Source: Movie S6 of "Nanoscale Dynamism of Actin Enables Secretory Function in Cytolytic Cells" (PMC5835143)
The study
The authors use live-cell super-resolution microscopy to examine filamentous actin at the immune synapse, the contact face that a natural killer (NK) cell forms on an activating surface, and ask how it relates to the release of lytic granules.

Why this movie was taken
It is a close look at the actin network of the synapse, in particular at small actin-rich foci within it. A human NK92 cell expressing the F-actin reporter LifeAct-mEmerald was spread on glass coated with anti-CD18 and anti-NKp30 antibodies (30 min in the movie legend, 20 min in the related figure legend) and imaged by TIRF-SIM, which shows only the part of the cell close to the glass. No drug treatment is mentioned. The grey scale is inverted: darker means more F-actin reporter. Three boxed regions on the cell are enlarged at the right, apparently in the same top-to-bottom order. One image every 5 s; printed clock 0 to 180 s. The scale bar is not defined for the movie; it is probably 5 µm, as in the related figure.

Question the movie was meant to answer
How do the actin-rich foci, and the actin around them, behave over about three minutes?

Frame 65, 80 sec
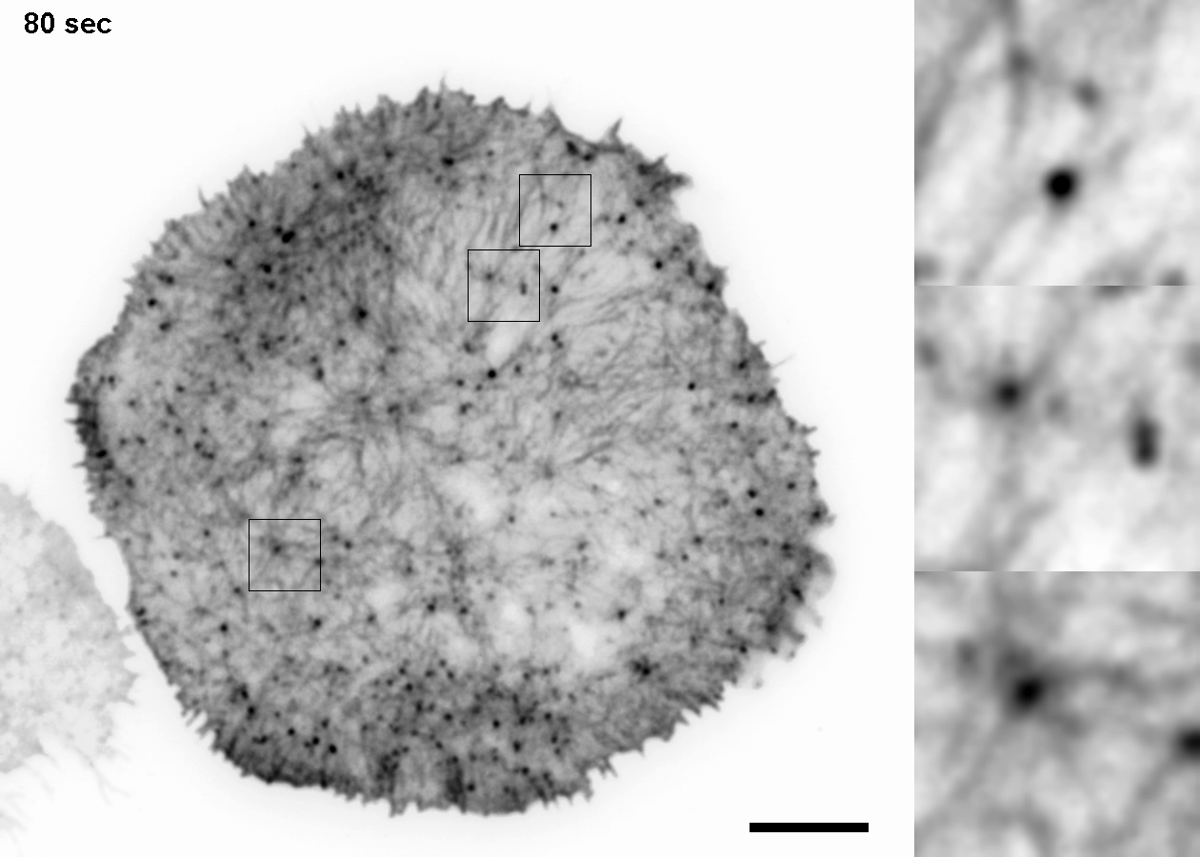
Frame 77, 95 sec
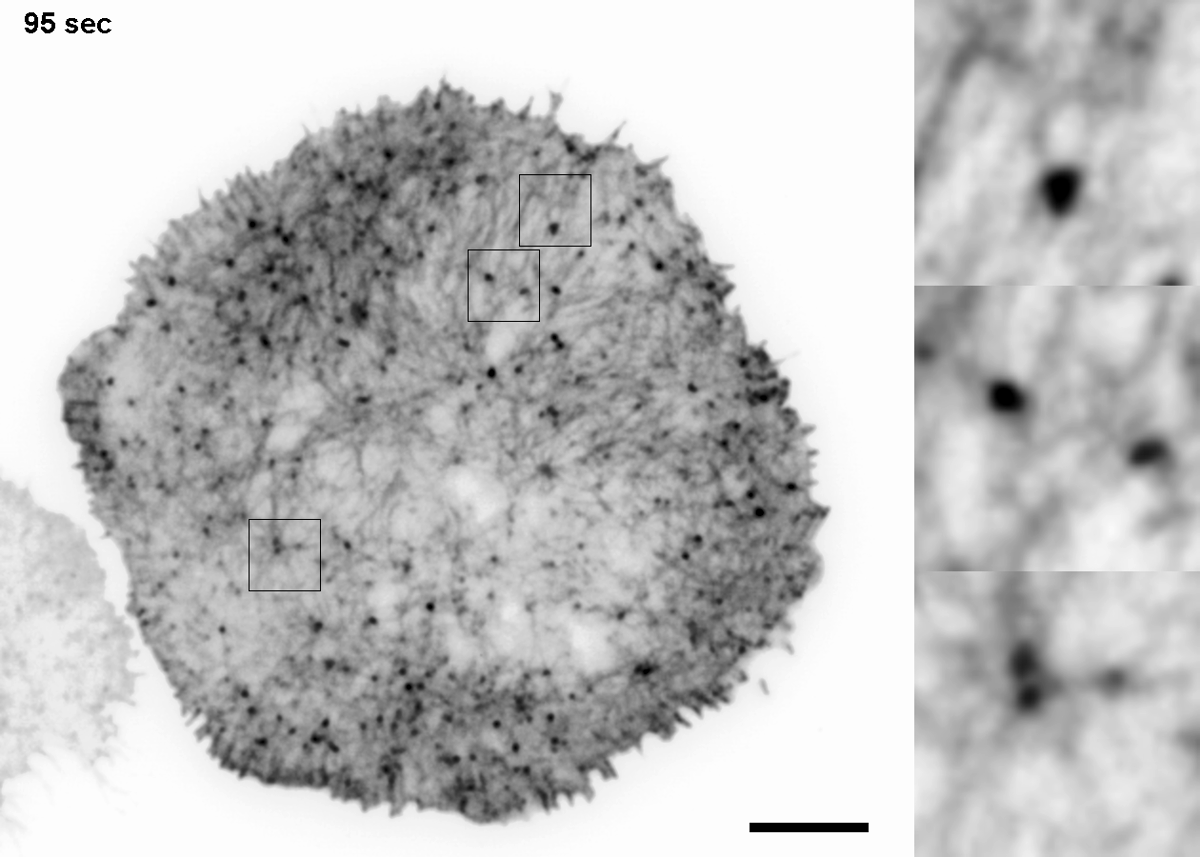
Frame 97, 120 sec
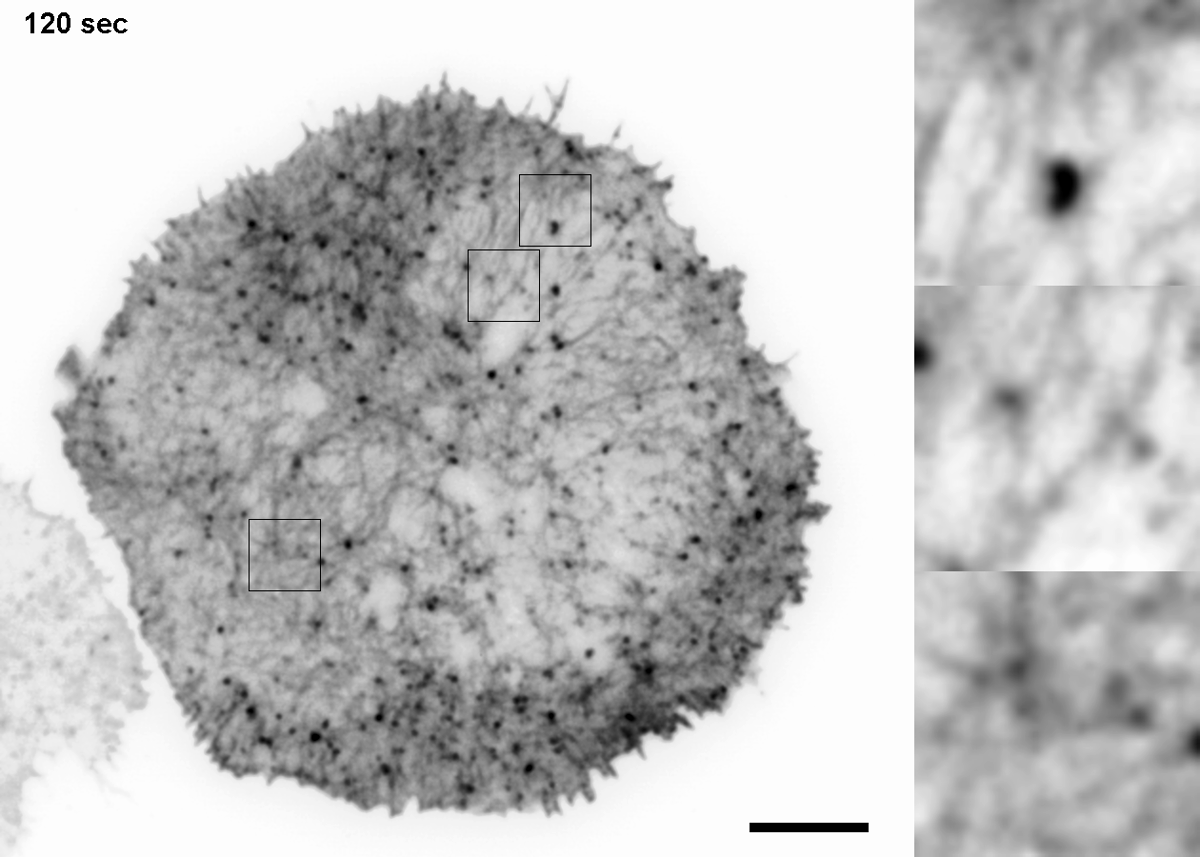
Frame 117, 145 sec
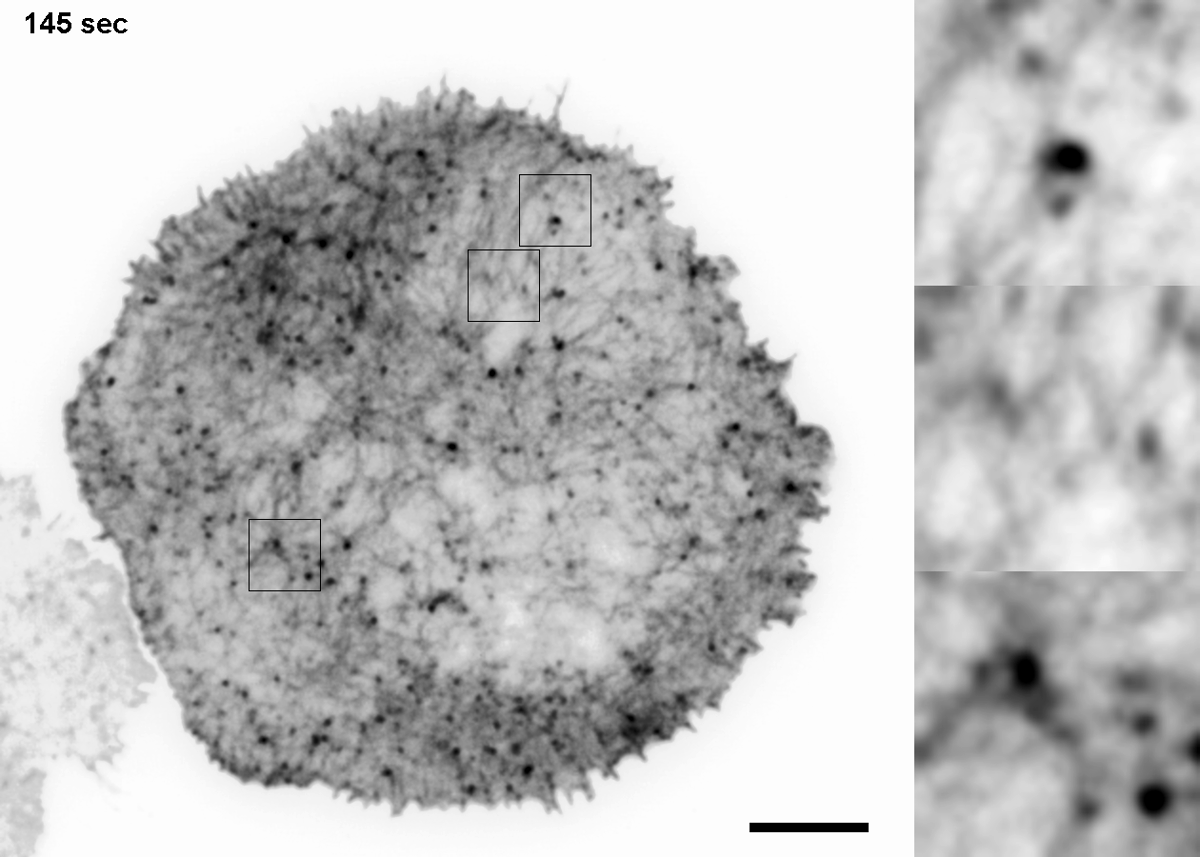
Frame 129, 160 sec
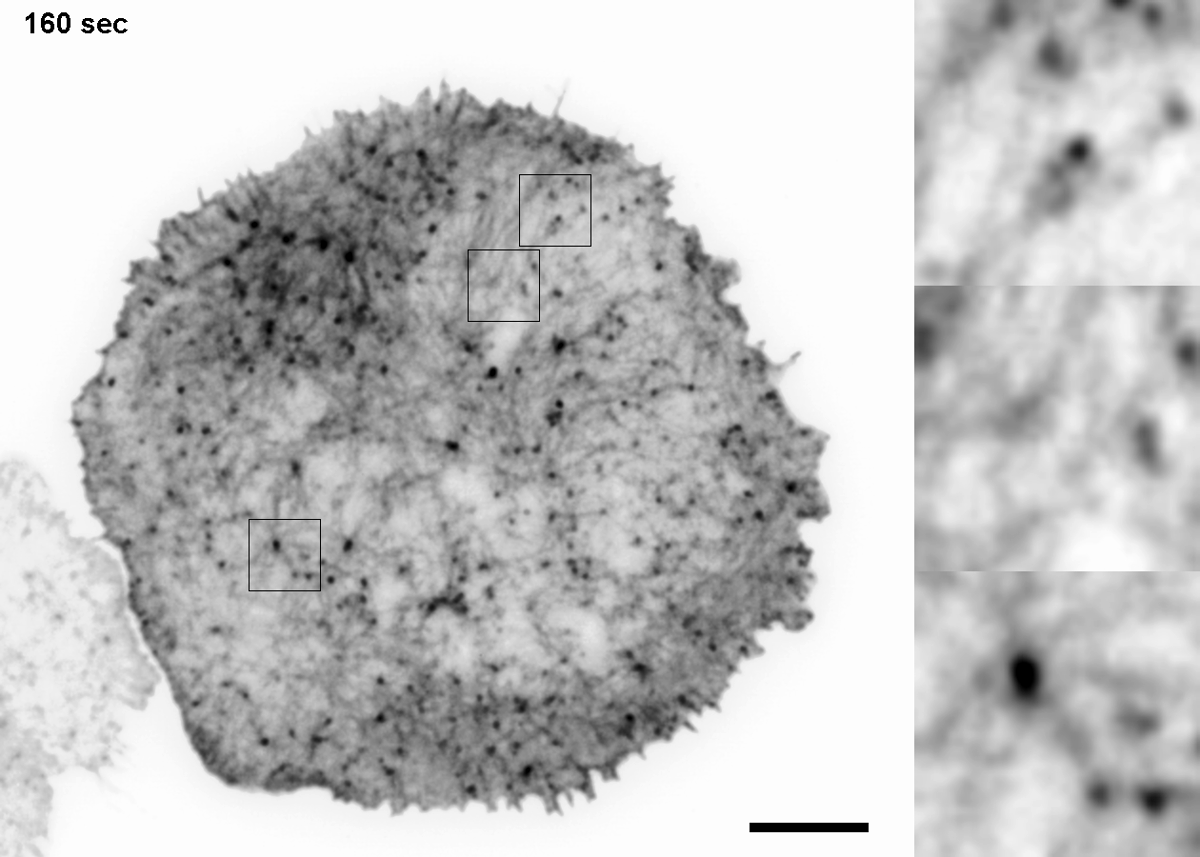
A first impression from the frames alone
A doublet dissolves and re-forms with nearly the same axis and spacing. Seen: two foci stand apart at 95-105 s along an axis nearly parallel to the strand entering from above. They disappear one after the other by 115 s. At 130-135 s a new pair occupies nearly the same two positions, with similar spacing (about 0.3-0.4 µm if the bar is 5 µm) and orientation, before the core becomes single. Return of one focus could be chance in a crowded mesh; return of a pair with its geometry is less likely to be. Inference: two closely spaced nucleating sites, or one structured object such as the two sides of an adhesion, a membrane invagination or a docked vesicle, may outlast its actin. Alternatively, the surviving strand simply fixes where actin can gather, which would preserve the axis.

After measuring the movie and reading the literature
A fading actin pair brightens near its place
In one natural killer cell, two neighbouring actin dots fade almost into the mesh and brighten again about 15-20 s later in roughly the same places, which fits a modest general tendency of dots in that cell to come back where they were and needs no special two-part structure.

The synapse of this NK cell is a restless mesh of actin fibres dotted with bright foci. In the lowest enlargement two foci stand about 0.4 um apart from 95 s, fade, and are prominent again at 130-135 s. The first reader saw a doublet that dissolves and re-forms with its geometry, and asked whether a structured object lay beneath. No marker in this one-colour movie can test that cause directly.

The event is real but described too strongly. Enlargement and main panel agree linearly, and local signal rises while the pair fades, so focus loss or bleaching is not the cause. The foci fall to about half their contrast or less at 115-125 s, yet two weak maxima remain in every frame. Spacing before fading is 386-414 nm; it is 311 nm at 130 s and 489 nm at 145 s, against an error of about 19-26 nm. The axis is kept at 130-140 s; the spacing is not. Both peaks jump by 100-150 nm between 120 and 125 s, so these may not be the same foci.

The reader argued that a returning pair is less likely to be chance than a returning focus. I counted both in this cell. Single foci do return: 152 of 835 vacated sites regained one within 30 s, against 4.1% of nearby positions and 7.7% of weak mesh peaks. With residual actin matched the advantage is about twofold, and it shrinks as the site stays dim longer. Given this, paired returns are unremarkable: both members returned in 5 of 41 doublets, against 2.7 expected from independent returns. Strict return as two peaks in place occurred in 1 of 41, this pair, so weak coupling remains possible on a single case. Doublet axes are spread over all angles, which argues against a SIM direction artefact.

The likely account is two neighbouring mesh nodes that dim and brighten again. That is inference; whether fibres, bound receptors or membrane shape hold the site is untested. Movie S7 shows site return too, but just as strongly under CK666, where a relative threshold picks the brightest remaining peaks. This speaks against a memory specific to Arp2/3 foci and for slow persistence of the mesh.

The paper prints this sequence in Figure 4B as 'Fusion and split', with arrowheads on the pair at 130 s, without comment on its return in the passages read; Figure 3 does not analyse foci. Mesh nodes that split, merge and regrow are known in other cells, and ligand dots fix T-cell foci. What is left as new is a count of site re-use in one cell.

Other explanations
1. One structured object (two sides of an adhesion, invagination or docked granule) outlives its actin: about 8%. For: axis kept within about 5 deg; 5 paired returns against 2.7 expected. Against: spacing shifts by 90-180 nm, beyond the 19-26 nm error; the pair becomes one spot; the paired excess is small. Not tested directly: no marker.
2. The surviving strand alone fixes the axis: about 12%, and compatible with the best explanation. For: a strand enters from above and is clear at 110-115 s. Against: it does not by itself explain two particular positions. Not separately tested.
3. Pure chance in a crowded mesh: about 8%. For: about 16 such doublets per frame; the event was picked after the fact. Against: displaced pairs return in 0-0.3% and lost sites beat all controls.
4. SIM reconstruction, resampling or focus artefact: about 2%. Doublet axes across the cell are spread over all angles (30-64 per 15 deg bin), with only a mild local excess near vertical; background rises while the foci dim; inset scaling is linear.

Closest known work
Nearest: PMC5708734 (opened by keyword): cortical actin clusters that are nodes of the mesh split, merge, shrink and extend from the existing mesh in 1 s to tens of seconds. Same kind of structure and dynamics; return to a vacated site is not measured in the passages found. Left as new: only a count of how often foci return to a lost site, in one cell.
PMC4355629 (opened by keyword): T-cell actin foci form de novo where receptors are engaged; printed ligand dots set their positions and CK666 removes LifeAct from the dots within 5 s. A fixed site can template foci; no doublets, no return described in the passages found.
PMC6917489 (opened by keyword): Arp2/3 foci in B-cell synapses with lifetime and displacement; foci and fibres generate each other; no site return found.
PMC5316839 (opened by keyword): actin asters in HeLa cells; nothing on site return found.
PMC10202956 (not opened, abstract opening only): podosome oscillations, a related idea in different structures.

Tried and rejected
Two-Gaussian fits hit their width limit in many frames and were replaced by band-pass peaks. Phase-correlation drift locked onto the static boxes; cross-correlation away from box edges gave cumulative shifts of about 2-3 px in two large regions and about 6 px inside the small box, so local motion of the mesh is not excluded. One drift script failed. One control-movie script returned nothing and was rerun leaner.
My first controls excluded sites used in the previous 60 s, which made the baseline too low (3.5% and 6.4%); without that filter it is 4.1% and 7.7%, and those are the numbers I keep.
Movie S7: return 33% versus 7.5% before CK666 (n=1,861), 45% versus 7.8% in frames 36-65 (CK666; n=1,699), 41% versus 5.5% late in washout (n=1,657). The threshold is relative, so under CK666 it selects the brightest remaining peaks; the test cannot isolate Arp2/3 foci, and it counts against a nucleator-specific reading. The jasplakinolide cell was not measured successfully.

